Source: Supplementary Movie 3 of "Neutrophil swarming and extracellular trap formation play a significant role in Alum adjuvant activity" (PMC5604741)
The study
The authors inject ovalbumin (OVA), alone or with Alum, into the ear pinna of mice and examine the early reaction at the injection site, partly by intravital multiphoton microscopy of the ear under anaesthesia, without surgery.

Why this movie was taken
It is the cell-tracking view of the area around an OVA/Alum injection in a LysM-eGFP reporter mouse, in which myelomonocytic cells carry eGFP and neutrophils are the brightest. Imaging began about 10 min after injection. The movie shows a 3D software rendering rather than raw fluorescence: green dots appear to mark detected GFP+ cells, which the paper treats as neutrophils, and coloured lines are their tracks. The colour code of the tracks is not stated. The white box and grid outline the imaged volume; Alum and tissue are not shown. Z steps were 2.5 µm. Single panel; scale bar 70 µm; the printed clock runs from 0 to about 15 min 33 s.

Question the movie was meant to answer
How do GFP+ cells move in the tissue around an OVA/Alum injection site?

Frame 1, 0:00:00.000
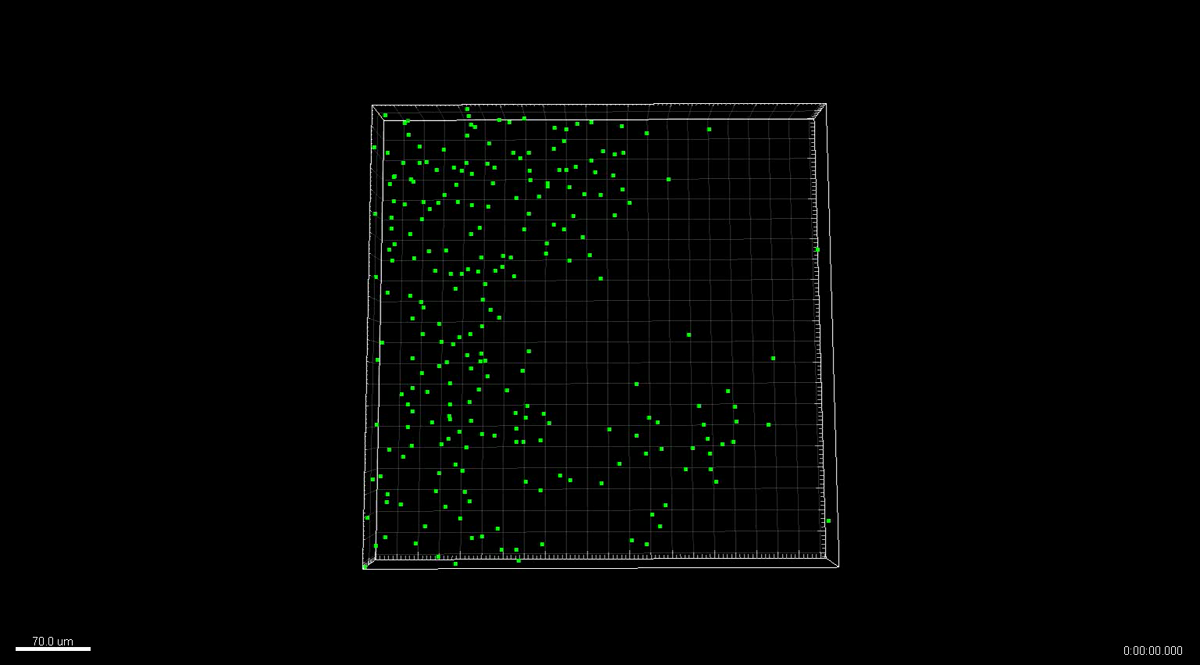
The system is the skin of a living mouse ear about ten minutes after injection of OVA with Alum. Resting dermis usually holds few neutrophils; most circulate in the blood. When a needle, fluid and particles disturb the tissue, damaged cells and resident macrophages and mast cells can release signals such as ATP, leukotriene B4 and chemokines. Neutrophils then adhere to venules, cross the vessel wall and crawl by actin-driven amoeboid movement, and in wounds they relay leukotriene B4 to one another and switch from patrolling to swarming (PMC7372224). The tracking asks whether cells here converge, wander or stay put.

Roughly two hundred GFP+ cells are already detected in a field about 400 µm wide, and they are unevenly spread: most occupy a broad band along one side and the adjoining corner, a looser group lies apart, and much of the rest is nearly empty. The rendering marks them as separate dots, but the paper's fluorescence recording of the same volume and clock shows GFP+ cells already packed together (about 1,000 µm² in projection) along a bright strand at the volume's edge, beside the crowded corner. The strand may be Alum, a hair or the needle track; it is not labelled. Recruitment, and probably clustering, therefore began before imaging. Some cells may still be intravascular, and some could be monocytes or macrophages. With no tracks drawn yet, this frame gives position but not movement.

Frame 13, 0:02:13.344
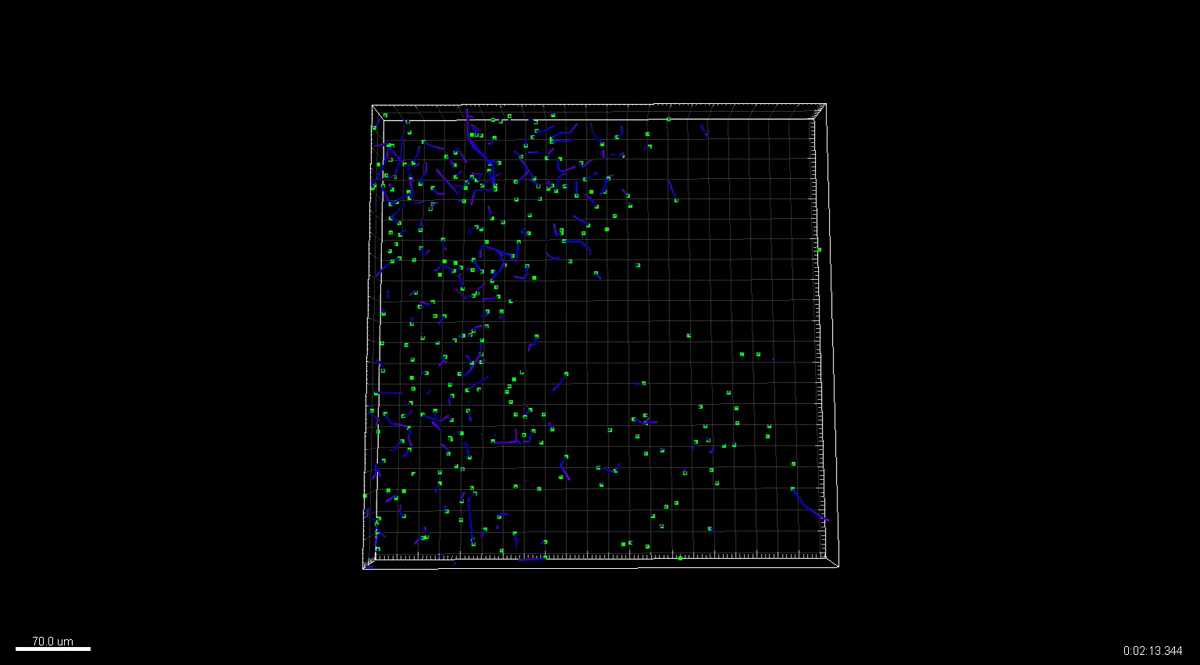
Many GFP+ cells are already crawling, but not in one direction. Over about two minutes, numerous cells in the densest corner of the band and along its length lay down paths of roughly 10 to 30 µm, some bent, pointing in many directions. Neighbours hardly move, including most of the looser group, so whole-tissue drift cannot explain the tracks.

The shorter paths imply about 5 to 15 µm/min, consistent with amoeboid neutrophil crawling in other tissues. A few are faster: one cell enters at the edge near the looser group and travels about 45 µm inward, roughly 20 µm/min. Such cells may be crawling inside vessels, or, in the crowded band, the software may have joined different cells, since positions update only every 44 s or so.

The band persists and the empty region stays nearly empty. The dots show no new cluster, but in the companion fluorescence the packed cells on the edge strand have spread from about 1,000 to 1,300 µm², so a modest aggregate is growing while most of its neighbours still search. Local injury signals probably prime the searchers; needle and fluid alone could cause this.

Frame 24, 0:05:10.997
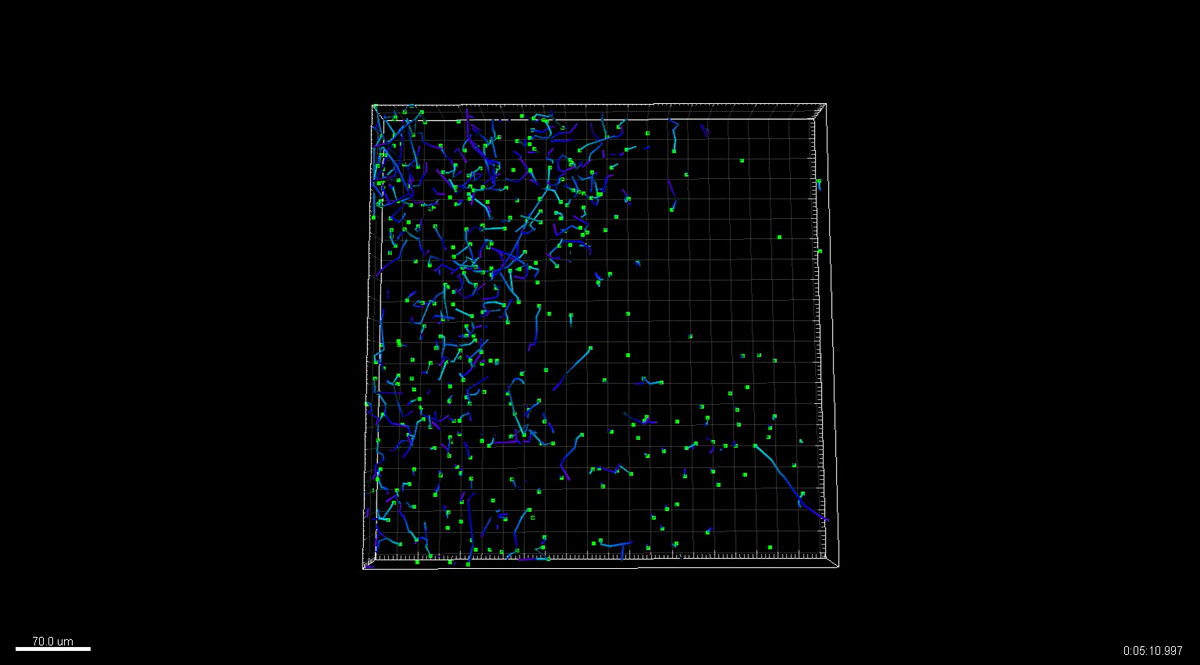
GFP+ cells keep patrolling most of the band, now with more persistence, while small groups begin to pack together within it. Over three minutes the paths in the crowded corner and along the band lengthen and cross, while cells along its inner margin go opposite ways: one crawls about 30 µm into the sparse region, while another moves along the margin toward the near corner. Taken alone, these paths suggest cells each holding its own polarity. The companion fluorescence adds what the dots hide: in the crowded corner several separate cells close up into one compact group, from about 130 to 290 µm², and the aggregate on the edge strand reaches about 1,700 µm². Patrolling and early, local swarm-like aggregation therefore coexist.

The cell that entered beside the looser group covers another 50 µm or so on nearly the same heading, toward a short row of GFP+ cells in that group. That is roughly 18 µm/min, plausible for guided crawling or travel along a vessel or fibre. Most of its neighbours barely move, so motility remains uneven. One near-straight path in the band jumps about 30 µm in one 44 s step, so linking error or intravascular movement remains possible.

A few new cells are detected in the sparse area. Newer path segments share a colour, so the code probably marks time, not speed.

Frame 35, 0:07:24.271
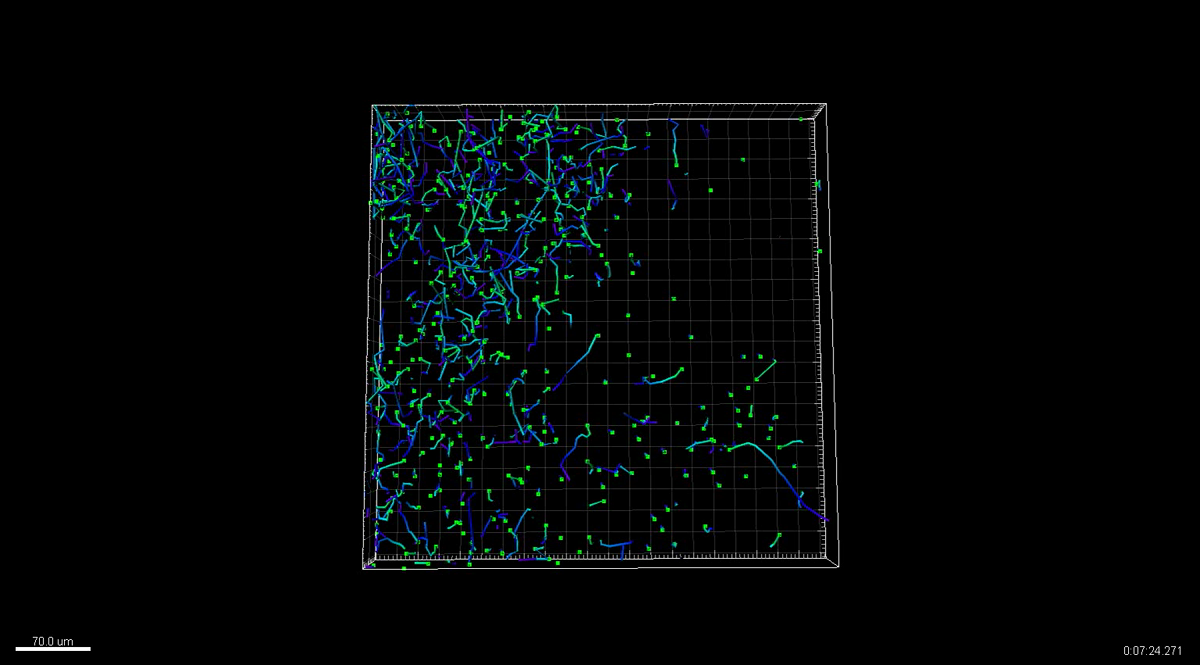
Many GFP+ cells are still searching within the band, while a few foci inside it gather cells. Over another two minutes, many cells in its upper half add angular path segments that turn back and cross, so they stay motile but many are gaining little net distance. This fits amoeboid cells repolarising often, perhaps in response to patchy local cues or collagen obstacles, although linking errors between crowded neighbours could add some of the zigzags. In the companion fluorescence the corner group is now a compact ball (about 320 µm²), a second group around a small bright body nearby has grown to about 420 µm², and the edge aggregate to about 1,900 µm²; each appears here as only a handful of dots.

Individual cells also change pace. The cell that entered beside the looser group bends its course, slows to about 11 µm/min and reaches the row of GFP+ cells there, and a second cell crawls about 20 µm from the edge toward the same row. These two share a destination. The cell heading from the band into the sparse region adds only about 10 µm, while another there adds about 20 µm. A few looser-group detections make paths of 20 to 25 µm, one in a single 44 s step that may be a linking error; most remain nearly still.

The newest segments share a new hue, supporting a time code.

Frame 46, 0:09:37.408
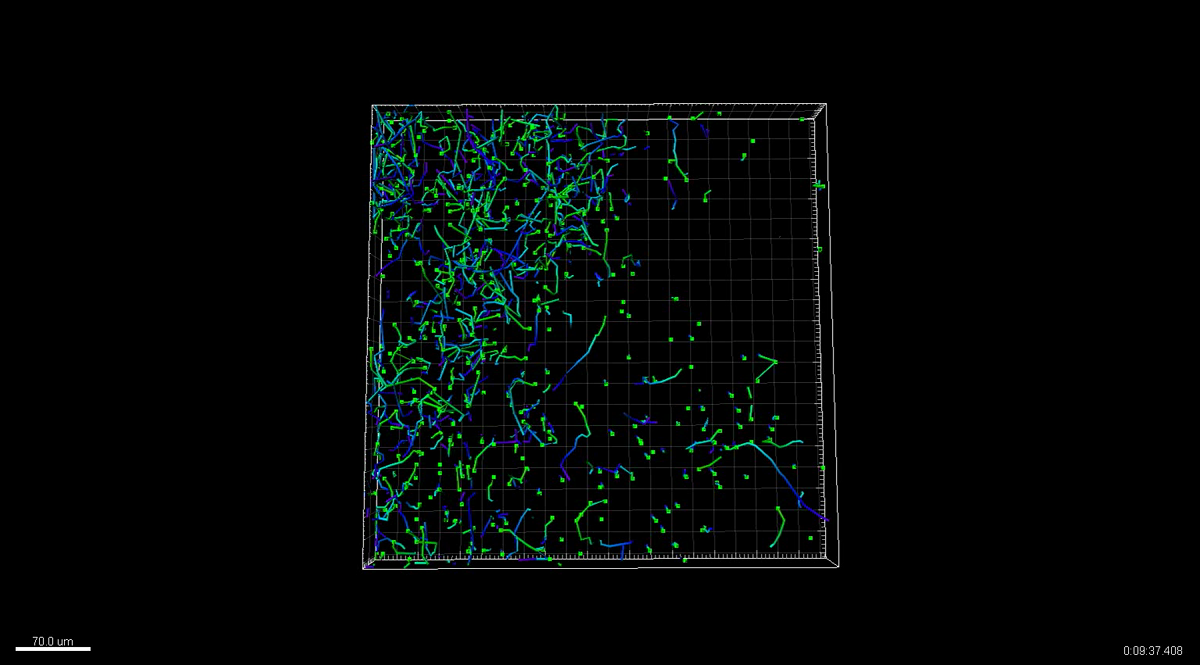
GFP+ cells stay motile along the whole band, with no overall direction, while the foci in the crowded corner keep enlarging. Over these two minutes many new path segments appear in the part farther from the corner. In the companion fluorescence, cells there have been changing position at a similar rate since the start, so this is continued crawling and accumulating track rather than an activating signal spreading along the band. Several paths there fan out in straight steps of roughly 30 µm or more per 44 s; that is fast for crawling, so some are probably linking errors between neighbours. The compact corner group has meanwhile reached about 560 µm² and its neighbour about 480 µm², suggesting that nearby searchers are being retained.

Isolated cells are better evidence of movement. The one travelling along the band's inner margin turns and adds about 30 µm in uneven steps, consistent with pausing and repolarising. The cell crossing into the sparse region advances about 20 µm and is then lost, perhaps out of the volume or below detection.

In the looser group an apparent sharp reversal is really two paths meeting, each made by one jump of about 20 µm between otherwise still positions, so probably a linking error. Another cell curves over about 35 µm. Two more cells approach the row that the early entrant joined, one from the edge and one straight along its side, so a local cue or a shared route, such as a vessel, probably leads there.

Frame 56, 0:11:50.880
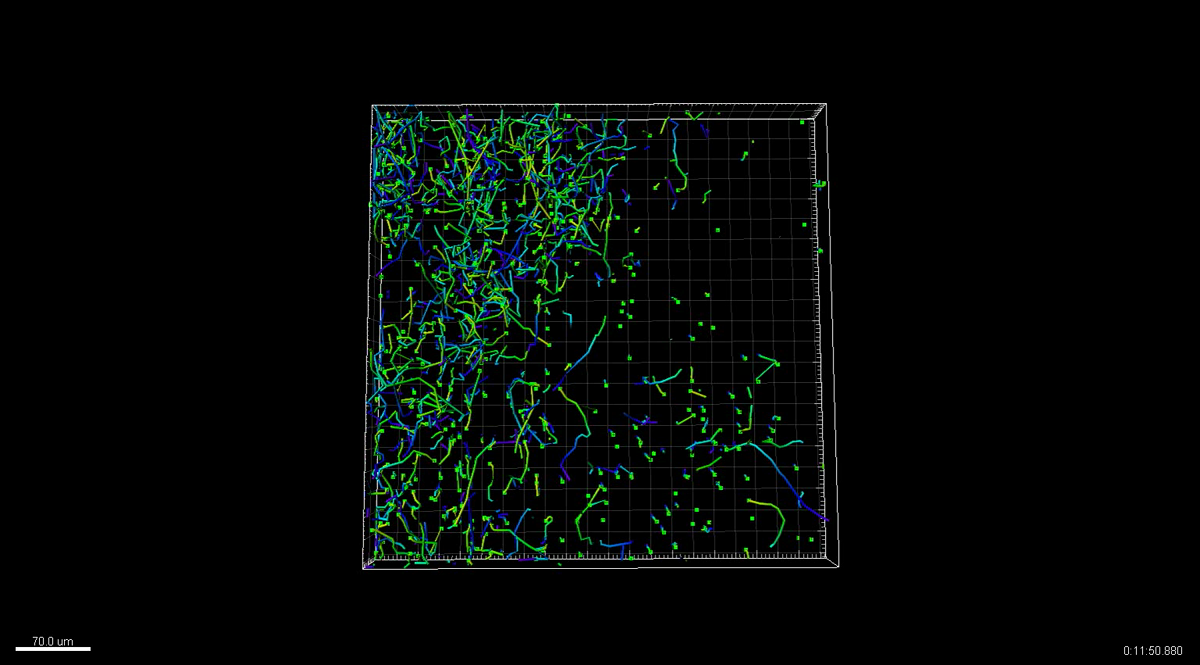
Many of the band's GFP+ cells go on searching along its length while the swarm-like foci in its crowded part grow. New path segments appear in every part of the band over these two minutes but point in many directions and cross. Old paths stay drawn, so the thickening mesh records accumulated movement, not rising cell number. The companion fluorescence shows what the mesh obscures: the compact corner group reaches about 680 µm², the group around the small bright body about 800 µm², and the edge aggregate nearly 2,000 µm². Cells pack against one another there, as in wound swarms, though no attractant was imaged.

Where paths can be separated, cells differ. One in the less crowded half keeps a steady course for roughly 50 µm, away from the dense corner, about 20 to 25 µm/min. The cell on the inner margin slows to about 10 µm/min, and one in the looser group swings through a wide arc, turning back toward the band. Such gradual turning suggests its leading edge is being steered or is bending around an obstacle. The early entrant's path no longer lengthens because it is now hard to separate within the row it joined. Another cell arrives there at about 11:06, while others leave, so the row looks like a stopping place rather than a growing swarm.

Most of the looser group barely moves, and only a few isolated detections appear in the sparse region.

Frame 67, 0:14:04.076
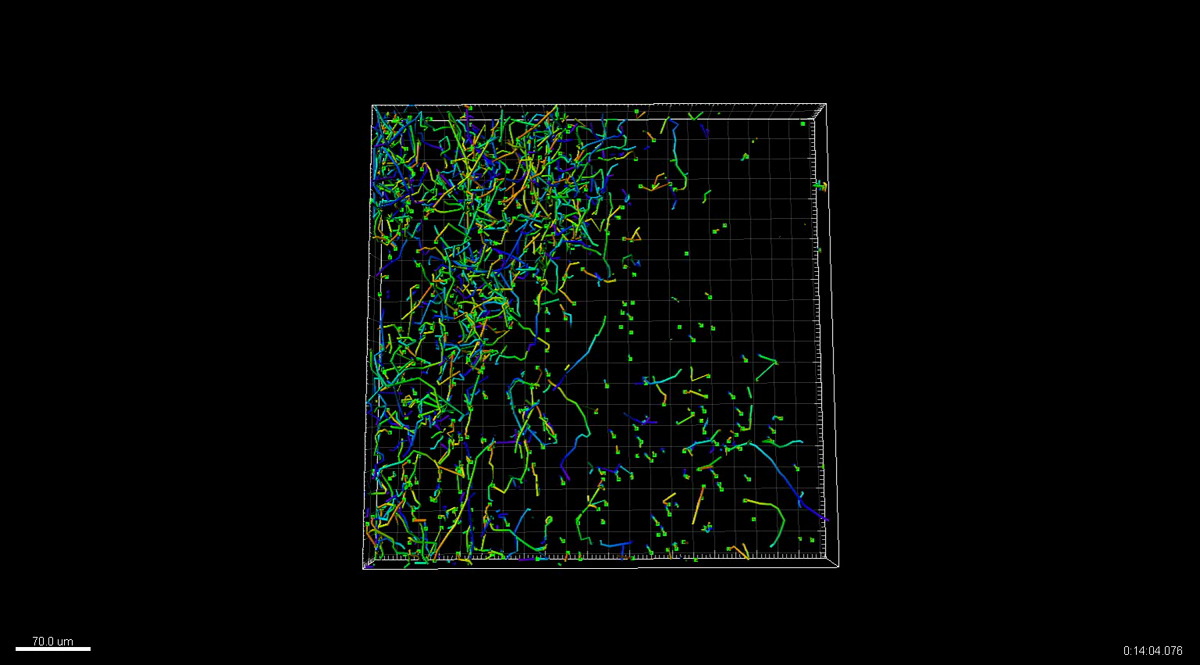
GFP+ cells are now divided between dense, growing aggregates and individual searchers between and beyond them. Over these two minutes the newest segments still run in many directions throughout the band, and the dots show no obvious gathering. In the companion fluorescence, however, the two compact groups in the crowded part each exceed 900 µm² and the edge aggregate about 2,300 µm². Tightly packed cells are hard to mark one by one, so the tracking underrepresents this gathering.

Cells beside the sparse region are the easiest to follow. One near the top of that margin makes a hooked path and turns sharply back, two others zigzag nearby, and the inner-margin cell adds only about 15 µm. A few tens of micrometres away, a string of detections barely moves, so this is active motility rather than tissue drift. That string lies on faint signal with no bright cells, so it is probably dim static tissue signal rather than arrested neutrophils.

In the looser group one cell makes a nearly straight run of about 35 µm and another bends sharply near the lower edge, while the wide-turning cell's path no longer lengthens. Motility there stays intermittent and limited to a few cells. Some segments of 30 to 45 µm in one step within the band are probably linking errors.

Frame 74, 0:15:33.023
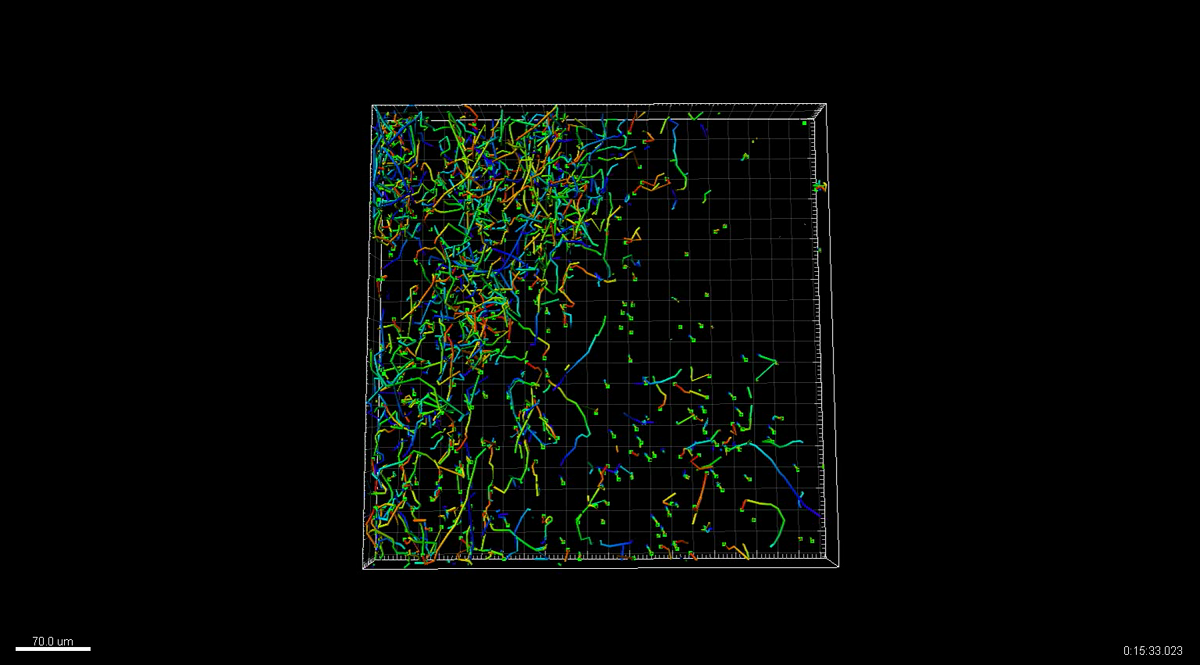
By the end of the recording, about 25 minutes after injection, GFP+ cells have gathered into several dense swarm-like aggregates while many others still crawl between them. The tracks alone do not show this: over the last 90 seconds new segments of roughly 10 to 20 µm appear throughout the band, especially where it narrows about halfway along, and there they turn and cross rather than meet. In the companion fluorescence the aggregate on the edge strand covers about 2,500 µm², two and a half times its starting area, and two compact groups nearby cover about 1,100 and 800 µm². A looser group deeper in the band, present from the start, has dispersed, so not every gathering is sustained.

At the band's margin, one cell makes a short turn while another continues its zigzag into the sparse region. In the looser group, the straight-running cell keeps its heading for another 10 to 15 µm, and most neighbours hardly move.

The uneven distribution has persisted throughout, so much recruitment probably preceded imaging. Aggregation at separate foci fits local attractant relay, perhaps around particles, damaged cells or the strand, but no signal or cell death was imaged. Without an OVA-only comparison in this recording, Alum's contribution cannot be separated from injection injury.

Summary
Neutrophils in injured skin can leave venules, crawl by actin-driven amoeboid movement and, when attractant relay is strong, swarm. At clock 0, about 10 min after OVA/Alum injection, roughly two hundred GFP+ cells already occupied a broad band, with a looser group elsewhere and a sparse region between. The paper's fluorescence recording of the same volume shows cells already packed along a bright strand at the volume's edge. By 2:13 many band cells were crawling in different directions while neighbours stayed nearly still. By 5:11 one cell entering beside the looser group travelled at roughly 18 µm/min, reaching a row of GFP+ cells by 7:24. Cells crawled along the whole band throughout, turning and crossing.

The dots alone show no obvious aggregate, but the fluorescence shows several. The edge aggregate grew from about 1,000 to 2,500 µm², and two compact groups in the crowded part grew from about 100 to 1,100 µm² and from 200 to 800 µm². A nearby static body kept its area, so brightening does not explain this. The system therefore combines individual searching with swarm-like gathering at several foci. The signals were not imaged.

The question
Partly. GFP+ cells move individually and unevenly: many in the band crawl along turning, crossing paths, while most in the looser group hardly move. Separable paths often suggest 5 to 20 µm/min. The contrast between groups is clear at 5:11. Separable band steps up to 7:24 have no common direction and at most a weak bias toward the edge strand. Yet growing aggregates, distinct in the fluorescence from about 7:24 and largest at 14:04 to 15:33, show that some cells gather.

Crowding, roughly 44 s steps and persistent old tracks make individual band paths unreliable, and packed cells are poorly separated, so the tracking underrepresents swarming. The mesh does not show rising cell number. The strand may be Alum, a hair or the needle track, so movement toward the deposit cannot be confirmed, and without an OVA-only movie, Alum's effect cannot be separated from injury.

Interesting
First, searching cells and growing aggregates coexist within tens of micrometres, and one early loose group disperses while others grow. Foci may need a sustained core, such as particles or dying cells. I am confident of the growth, not the cause; a death dye, labelled Alum and leukotriene B4 receptor blockade would test it.

Second, many nearly still looser-group cells coincide with bodies bright in another, unidentified channel, about 40% at the start against 11% expected by chance. They may be fixed or autofluorescent dermal cells rather than arrested neutrophils. The still detections that accumulate in the sparse region lie on faint signal and are probably not recruited cells. Ly6G with macrophage markers would test both.

Third, the early entrant travels roughly 100 µm to a row of GFP+ cells, and two later cells approach the same row while others leave. It may be a vessel, a hair follicle or a local cue. I am fairly sure of the paths because both recordings show them; vessel dye would identify the route.

